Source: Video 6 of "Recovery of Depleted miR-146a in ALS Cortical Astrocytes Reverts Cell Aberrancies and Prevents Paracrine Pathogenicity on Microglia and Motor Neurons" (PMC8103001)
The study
The authors culture astrocytes from the cortex of 7-day-old mice carrying human mutant SOD1-G93A (an ALS model) or wild-type mice for 13 days in vitro. They test whether raising miR-146a, or treating with the compound vinyl sulfone, alters the mutant astrocytes and their effects on motor neurons and microglia.

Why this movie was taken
It is part of the calcium imaging set. From its citation order it should show untreated SOD1-G93A astrocytes given 100 µM glutamate; the file has no descriptive caption or label. Cells are loaded with the ratiometric calcium dye Fura-2, excited at 340 and 380 nm and viewed with a 40x objective. Pseudocolour shows the 340/380 ratio; a higher ratio means higher intracellular calcium. No colour key is visible; blue for low and yellow-red for high is assumed. Single panel. Full recordings had 5 min of baseline then 10 min after glutamate, with image pairs every 250 ms; which part this movie covers is not stated. No clock or scale bar.

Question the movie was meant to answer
Does intracellular calcium in these astrocytes change over time with glutamate, in which cells, and how?

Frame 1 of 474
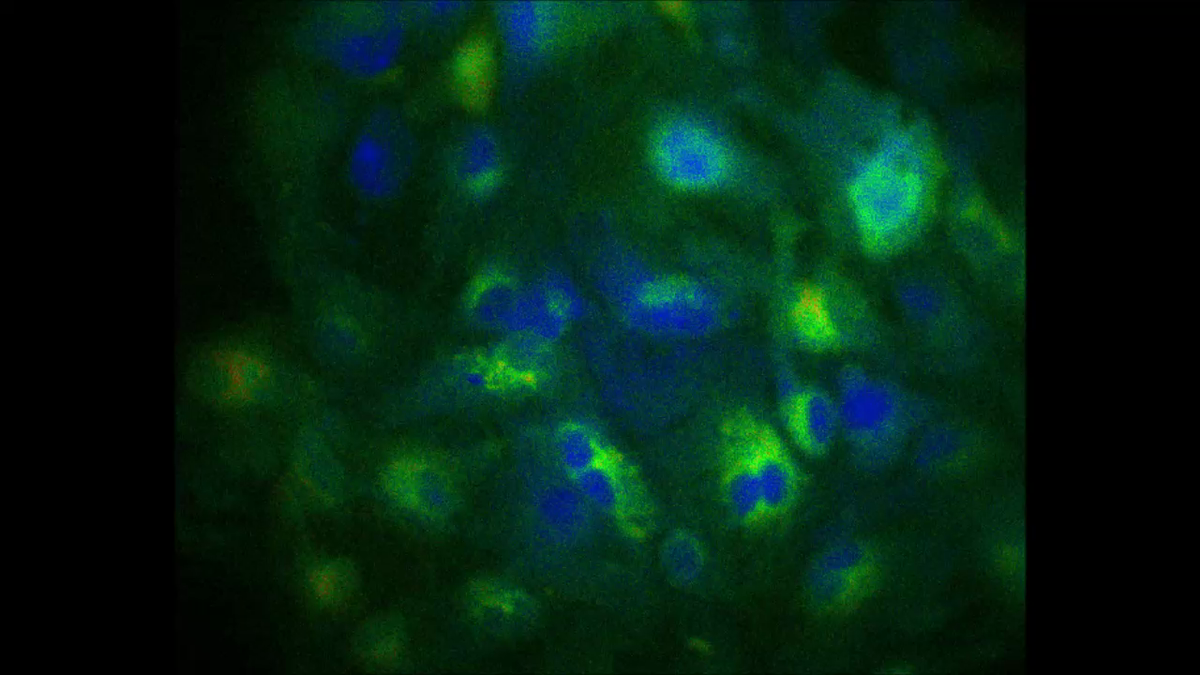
These are cultured cortical astrocytes, presumably carrying mutant SOD1-G93A, which spread as a flat, overlapping layer. Astrocytes hold cytosolic calcium low by pumping it into the endoplasmic reticulum (ER) and out of the cell. From other work, glutamate can activate metabotropic receptors such as mGluR5, whose Gq–phospholipase C–IP3 signalling releases ER calcium; store-operated entry can then prolong the rise. Glutamate uptake also loads sodium, which may drive calcium in through the sodium-calcium exchanger. Gap junctions and released ATP can spread the signal between neighbours. The experiment asks which mutant cells respond to glutamate, and whether by a transient, a plateau or oscillations.

The cells already differ from one another: most have a low or intermediate Fura-2 ratio, while a few have a locally high ratio beside the nucleus. In many cells the oval nucleus reads low within a higher-ratio perinuclear cytoplasm, and some show two nuclei close together, either a binucleate cell or touching neighbours. The perinuclear signal may partly come from dye trapped in ER or mitochondria, so it need not be raised cytosolic calcium. Two large, strongly loaded cells have intermediate ratios; their brightness alone does not mean activation. One frame cannot tell resting cells from stimulated ones.

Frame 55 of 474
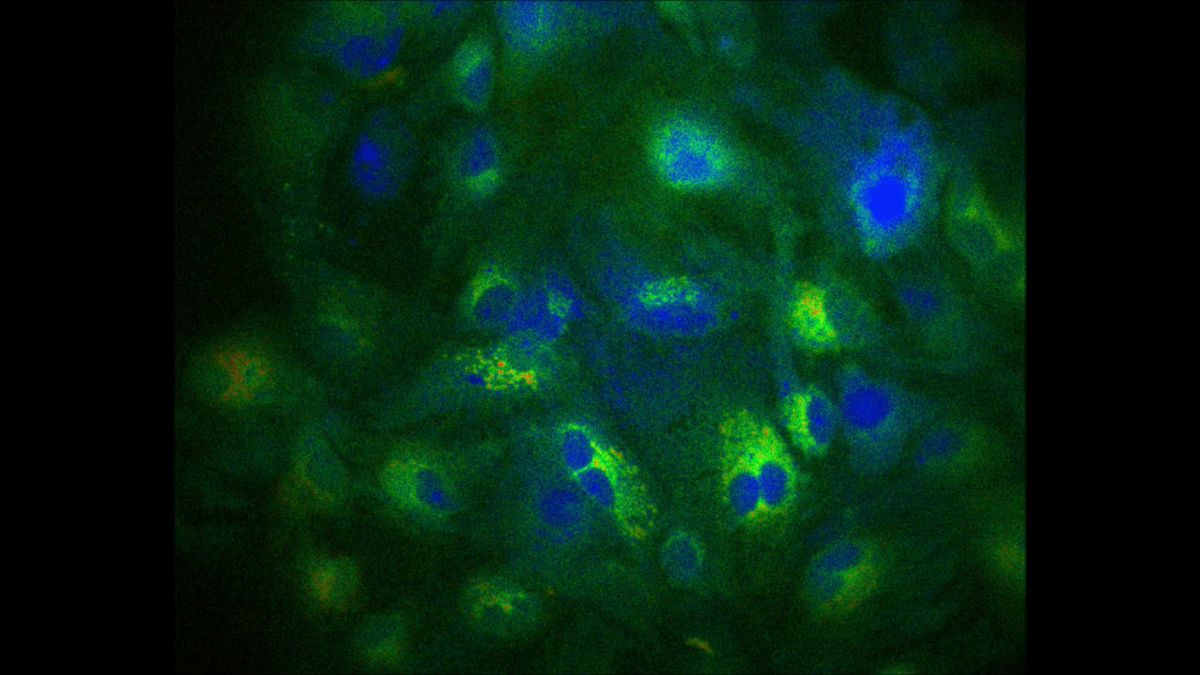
Several astrocytes lower their cytosolic calcium together while most of the layer holds steady. In one of the two large, strongly loaded cells, the Fura-2 ratio falls quickly at first and then more slowly, most clearly over the nucleus, so its intermediate starting ratio was above its resting level. One of two small neighbouring cells starts higher and falls more gradually, until its nucleus stands out as low. A narrow cell at the margin also falls, and the large cell beside the small pair stays raised, losing ratio only in part of its sheet. The other strongly loaded cell barely changes.

Probably these cells are recovering from earlier calcium rises as ER and plasma-membrane pumps clear the ion. The nucleus may show this best because it lacks organelle-trapped dye. Sharper focus could add to the early drop, but the decline continues afterwards. Falls in several cells over the same stretch could mark the tail of a shared earlier response, perhaps to glutamate, or separate spontaneous spikes; the rises themselves were not recorded.

The steady perinuclear signal now resolves into granules, supporting dye trapped in organelles.

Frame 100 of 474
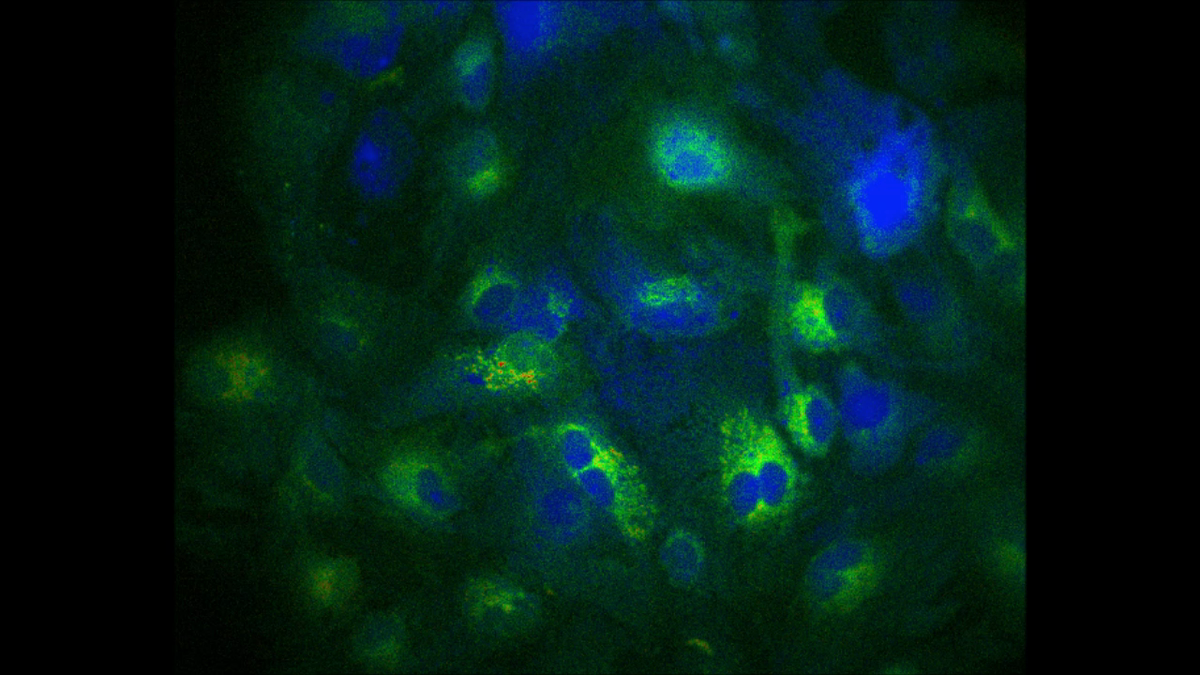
A local group of astrocytes now fires a brief calcium transient. At frame 85 the ratio is raised through the whole body of one cell on the far side of the layer, nucleus included, while two nearby cells also rise, one of them weakly. All three are back down at frame 100, with the first cell's nucleus low again. Because the nucleus joins in, this is a real cytosolic rise rather than organelle-trapped dye. ER release through IP3 receptors, ended by pumping, probably underlies it. The cells rise in the same image, which is compatible with coupling by gap junctions or ATP, but each image is held until the next, so onset order and duration cannot be read.

Elsewhere, the large cell at the margin beside the two small neighbours finishes clearing by frame 85, and the nucleus beside the brightest perinuclear cytoplasm also falls. By frame 100, fresh rises appear in one small neighbour, in a cell overlapping the granular one, and more weakly in a thin process. Both strongly loaded cells stay steady. After a nearly quiet image at frame 70, activity is restarting in scattered cells; this could be spontaneous or an asynchronous response to glutamate.

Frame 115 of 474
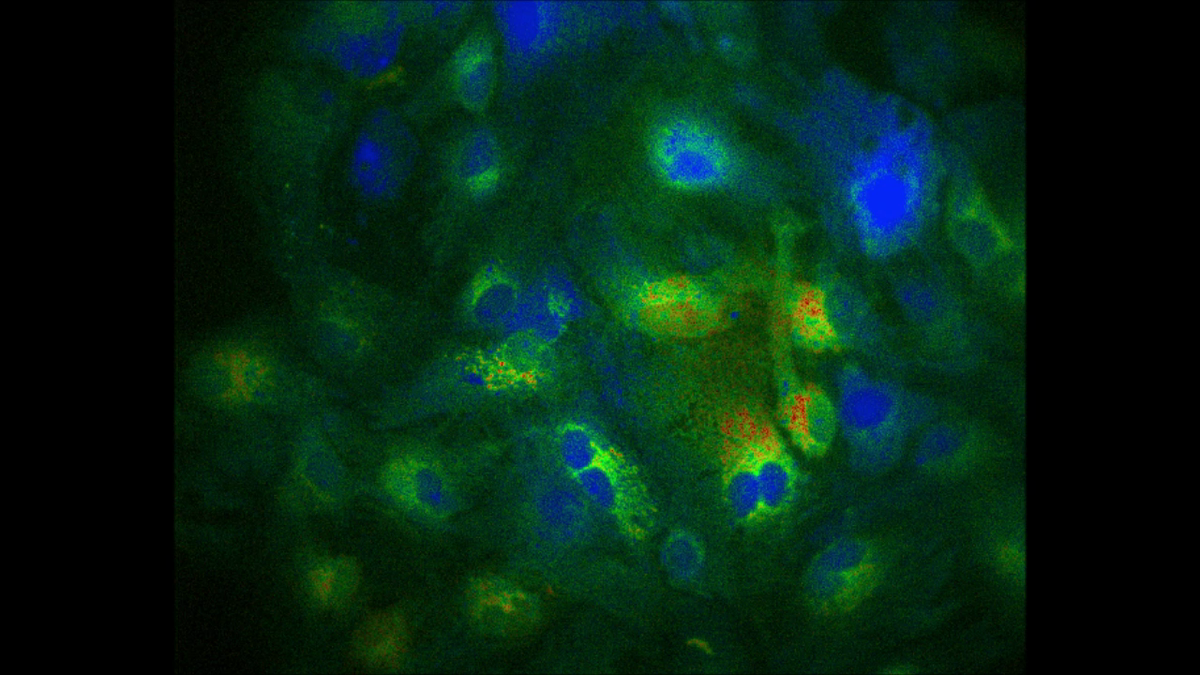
A stronger calcium rise now fills a large, flat astrocyte in the centre of the layer. Its nucleus goes from low to high ratio, and so does a broad thin sheet reaching toward the binucleate cell, either its own spread cytoplasm or another flat cell. The neighbouring astrocyte with the thin process joins in, its nucleus rising along with its cytoplasm. IP3-driven ER release shared through gap junctions or ATP remains the likeliest mechanism, but these frames do not show which cell fired first.

The binucleate cell is less certain. Its ratio climbs only on the side facing the active sheet, while both nuclei stay low, so overlap with that sheet in widefield could explain it. The same caution applies to the cell across the process, whose nucleus rises little.

Two distant small cells also rise, one of them already seen at frame 85, which had cleared at 100. The small neighbour that was up at frame 100 has relaxed, while the cell overlapping the granular one stays mildly raised. Both strongly loaded cells remain low, so activity is still patchy; a glutamate contribution remains unproven.

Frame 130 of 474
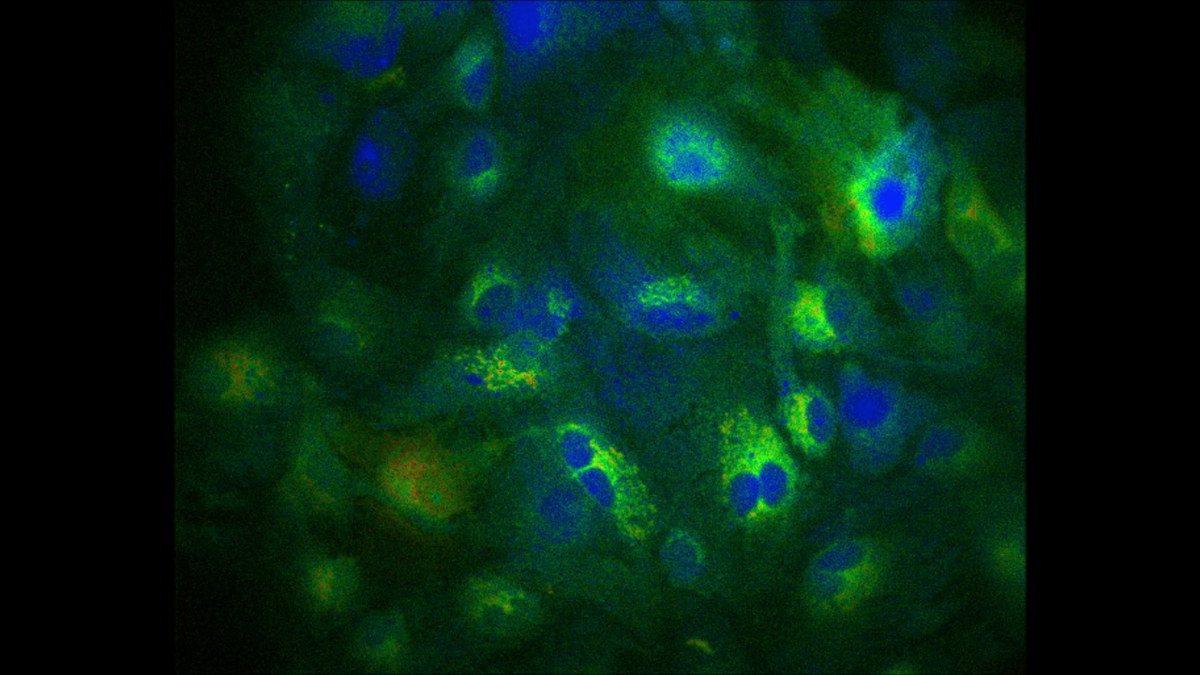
Calcium activity passes from one set of astrocytes to another. The central flat cell and the sheet beside it have cleared their calcium, and its nucleus reads low again, as does that of the neighbour with the thin process. The binucleate cell's raised side fell along with the sheet while its nuclei never rose, which supports overlap rather than its own response.

Meanwhile one large, strongly loaded astrocyte becomes active. Its ratio rises along one flank and across its broad lamella, but its nucleus stays low. This could be a wave still entering the cell, an overlapping neighbour, or a nucleus whose very bright signal already sits at the bottom of the ratio scale, hiding small rises. The cell beside it at the layer's edge also rises. The far-side cell that fired at frame 85 fires again throughout, nucleus included, so it can spike repeatedly, probably from a refilled ER store.

All this appears in one step, because each image is held for 15 frames. The synchrony is therefore not biological evidence, and neither a plateau nor clearance speed can be read. Recruitment is broad, but glutamate's role remains unproven.

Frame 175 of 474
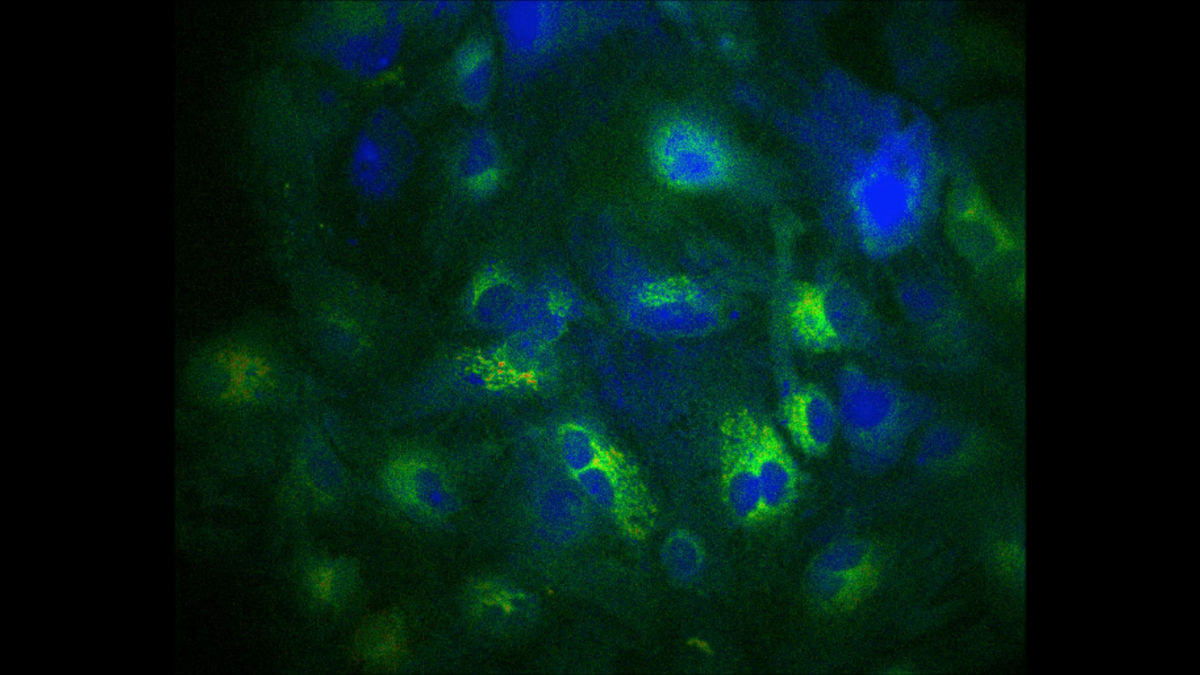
Several astrocytes now show repeated calcium spikes. The far-side cell that was high at frame 130 clears by 145, rises throughout again by 160 and has cleared by 175, its nucleus low. A small cell below it alternates oppositely, high at 145 and 175 but low at 130 and 160. The cell overlapping the granular one rises again at 160, as at frame 100. Repeated IP3-receptor opening and pump-driven store refilling would explain this. In cultured cortical astrocytes, mGluR5 activation can produce such oscillations, or instead a peak and plateau (PMC10886878), but oscillations can also arise spontaneously.

The strongly loaded cell clears its flank and lamella together by frame 145, which fits its own transient better than an overlapping neighbour. At 145 the large marginal cell that began the movie raised rises again, nucleus and sheet, with a narrow cell beside it, and has cleared by 160. At 160 the two small neighbouring cells spike, nuclei included, a strip of cytoplasm below the paired-nuclei cell rises, and the thin process rises mainly at its far end, suggesting a local signal. Few cells are raised at 175.

The fixed step between images means the true spike frequency cannot be read.

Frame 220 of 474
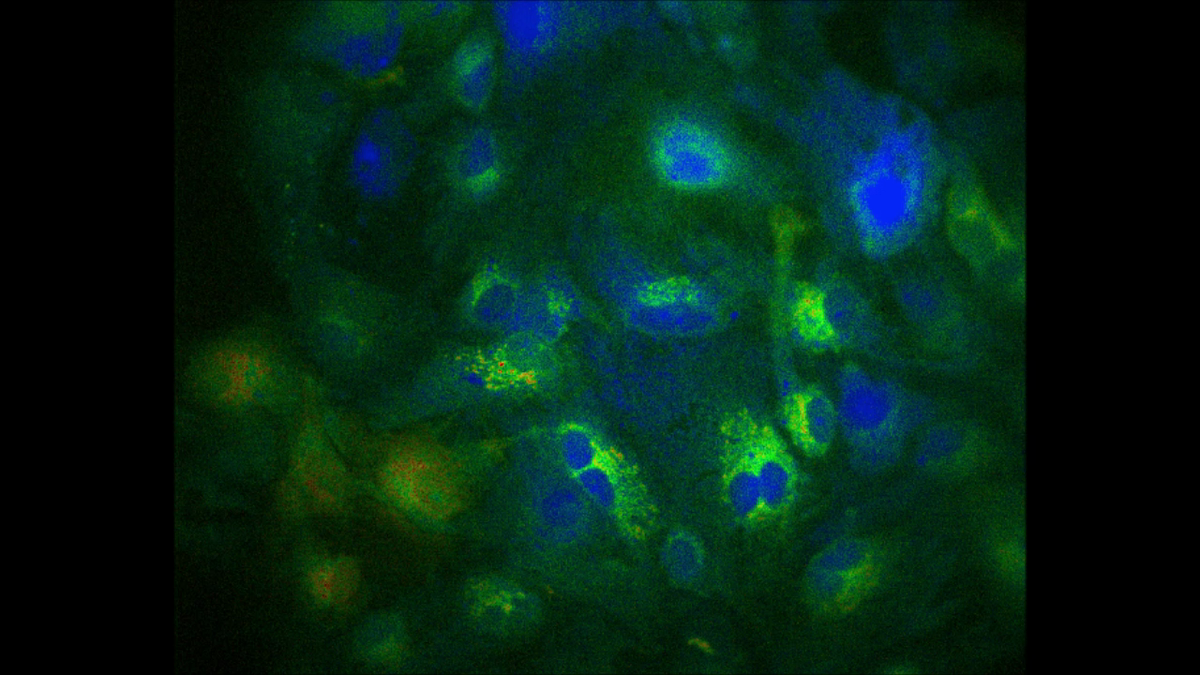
Calcium spiking continues, and two astrocytes that had looked quiet or ambiguous now clearly take part. The far-side cell that spiked earlier rises throughout by frame 190, with a weaker rise in its neighbour. By 205 it has cleared, while a strongly loaded astrocyte, the binucleate cell and two small neighbouring cells rise. Those have recovered by 220, when the far-side cell and its neighbour are up again and the process rises at its far end.

The strongly loaded cell rises across its lamella, highest at one edge, and its nucleus also rises, though less. This confirms a cell-wide transient of its own. Both nuclei of the binucleate cell rise too, so it can respond, which strengthens the view that its earlier one-sided rise was overlap.

Recurrence in the same cells fits IP3-driven ER release with pump-driven refilling. The apparent alternation between groups need not mean coordination, because images still change in abrupt steps. The other strongly loaded cell stays nearly steady, and glutamate's role remains unproven.

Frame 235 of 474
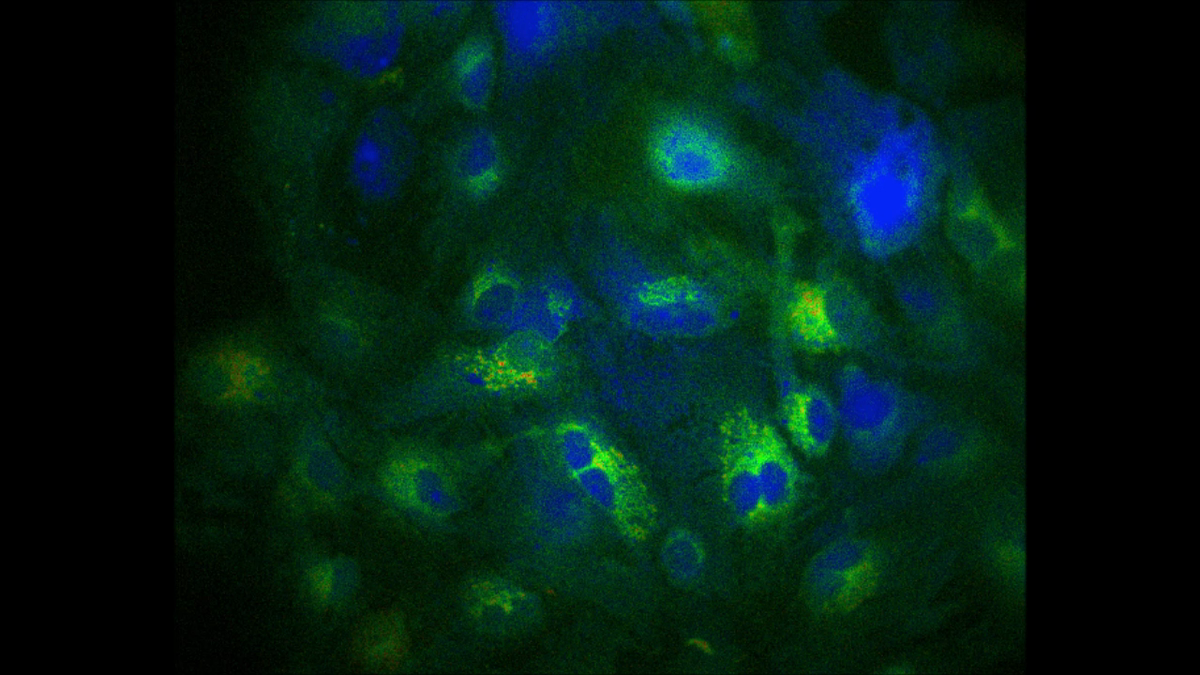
The far-side astrocytes end a shared calcium rise. The repeatedly spiking cell and its neighbour clear together, with both nuclei low again, and a small cell below them recovers, its nucleus low too. A fourth cell at that edge, also raised at 220, returns to its usual ratio, leaving only the granular perinuclear signal it carries at rest. Several adjacent cells high together and then low together suggests local coupling by gap junctions or ATP, though no wavefront or firing order is resolved. Pumping into the ER and out of the cell probably ends each rise.

Activity also appears elsewhere: the small cell just below this group rises again in its opposite phase, as does a cell at another margin of the layer. Calcium falls at the far end of the thin process. Near it, a diffuse strip beside the central flat cell rises weakly while that cell's nucleus stays low, probably marking an overlapping lamella.

Both strongly loaded cells change little. Turnover among small groups continues, without a layer-wide response that could be assigned to glutamate.

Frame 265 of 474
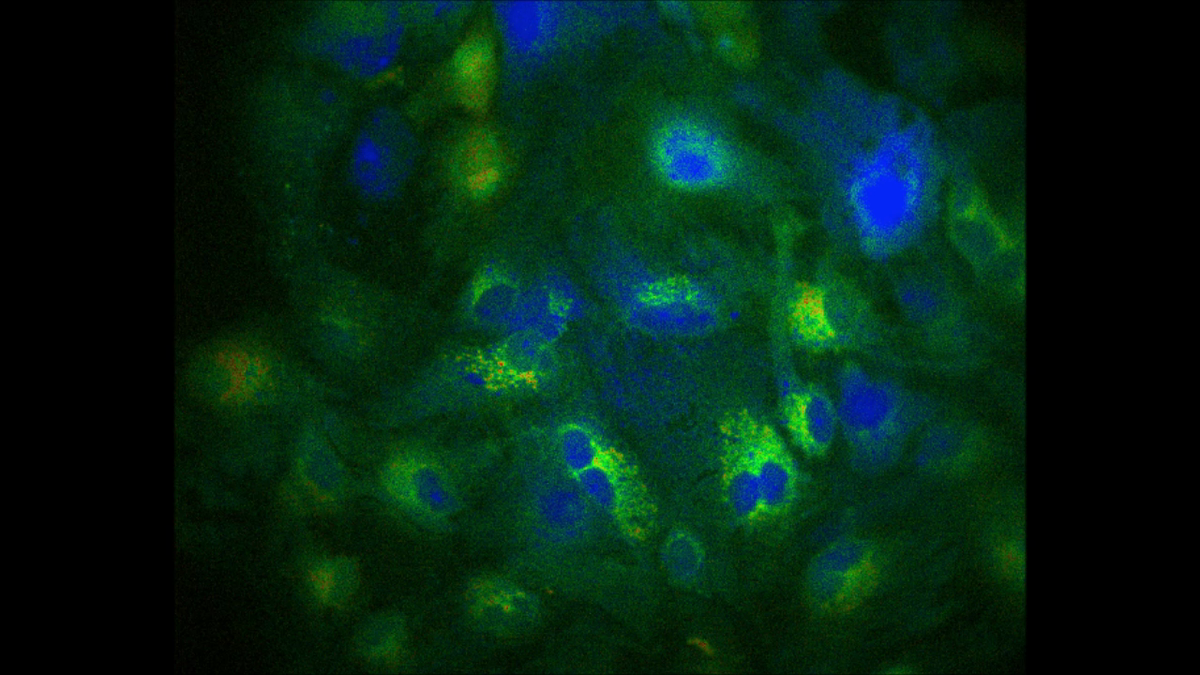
Calcium spikes keep returning in small groups of astrocytes. The repeatedly spiking far-side cell rises throughout by frame 250, nucleus included, along with its extension toward the paired-nuclei cell. A diffuse astrocyte between them rises too, its nucleus becoming hard to distinguish. Both have recovered by 265, when two small neighbouring cells elsewhere are high through their bodies and nuclei. Joint rises in neighbours again suggest local coupling, but simultaneous onset does not show direction. Another IP3-driven release from a refilled ER store is the likely source.

The more compact strongly loaded astrocyte, nearly steady until now, rises modestly over its nucleus by 250–255 and falls below its starting ratio by 265. It therefore probably has weak calcium changes of its own, which fits its early decline. The small cell below the far-side group and the strip beside the central flat cell have both recovered by 250.

Groups still take turns, so neither a shared glutamate response nor a sustained plateau is evident.

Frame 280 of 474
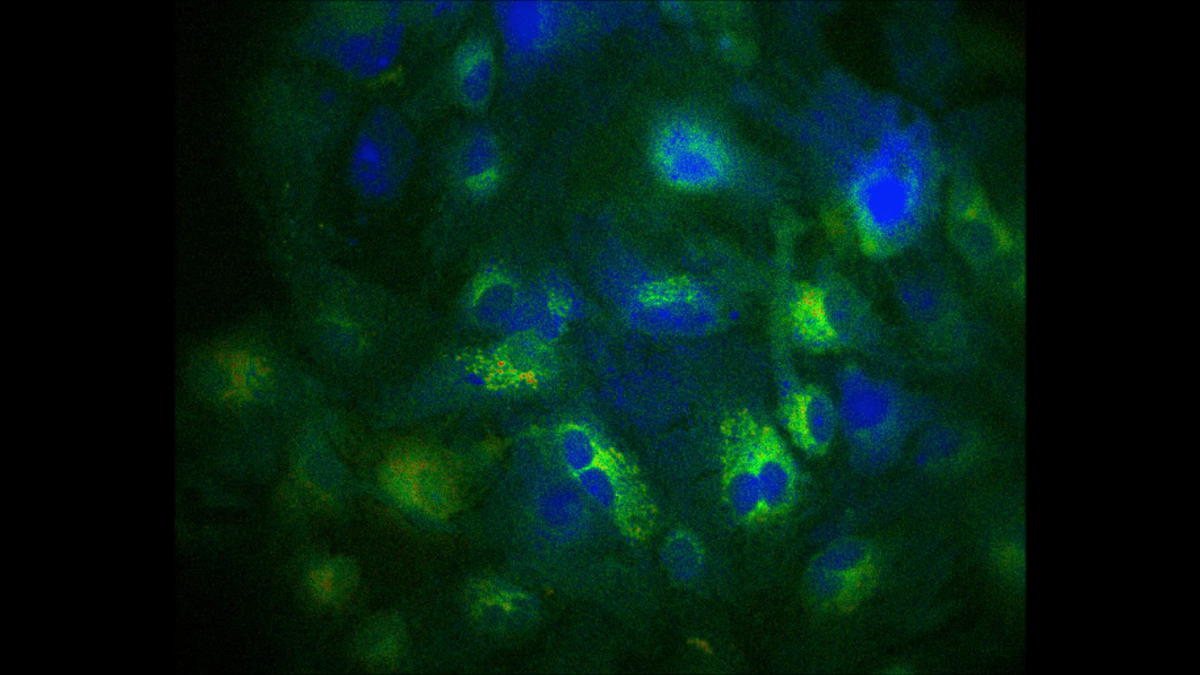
Calcium activity again passes from one group to another. The two small neighbouring astrocytes recover together, their nuclei returning to low ratio, and the cell at the layer's edge beyond them also falls. The repeatedly spiking far-side cell rises throughout, nucleus included, with its extension toward the paired-nuclei cell. This repeat fits another IP3-driven release from a refilled ER store. The diffuse astrocyte beside it, which joined the previous rise, keeps a low nucleus, so any coupling between them does not recruit the neighbour every time, or has not done so yet.

The larger strongly loaded astrocyte rises along one edge, next to a newly raised patch of cytoplasm, while most of its lamella stays low. This may be a local signal, an early wave or an overlapping neighbour. The cell overlapping the granular one rises weakly again.

These changes all appear between frames 277 and 280, after an almost unchanged stretch, so their order is lost and their synchrony is not evidence for a glutamate response.

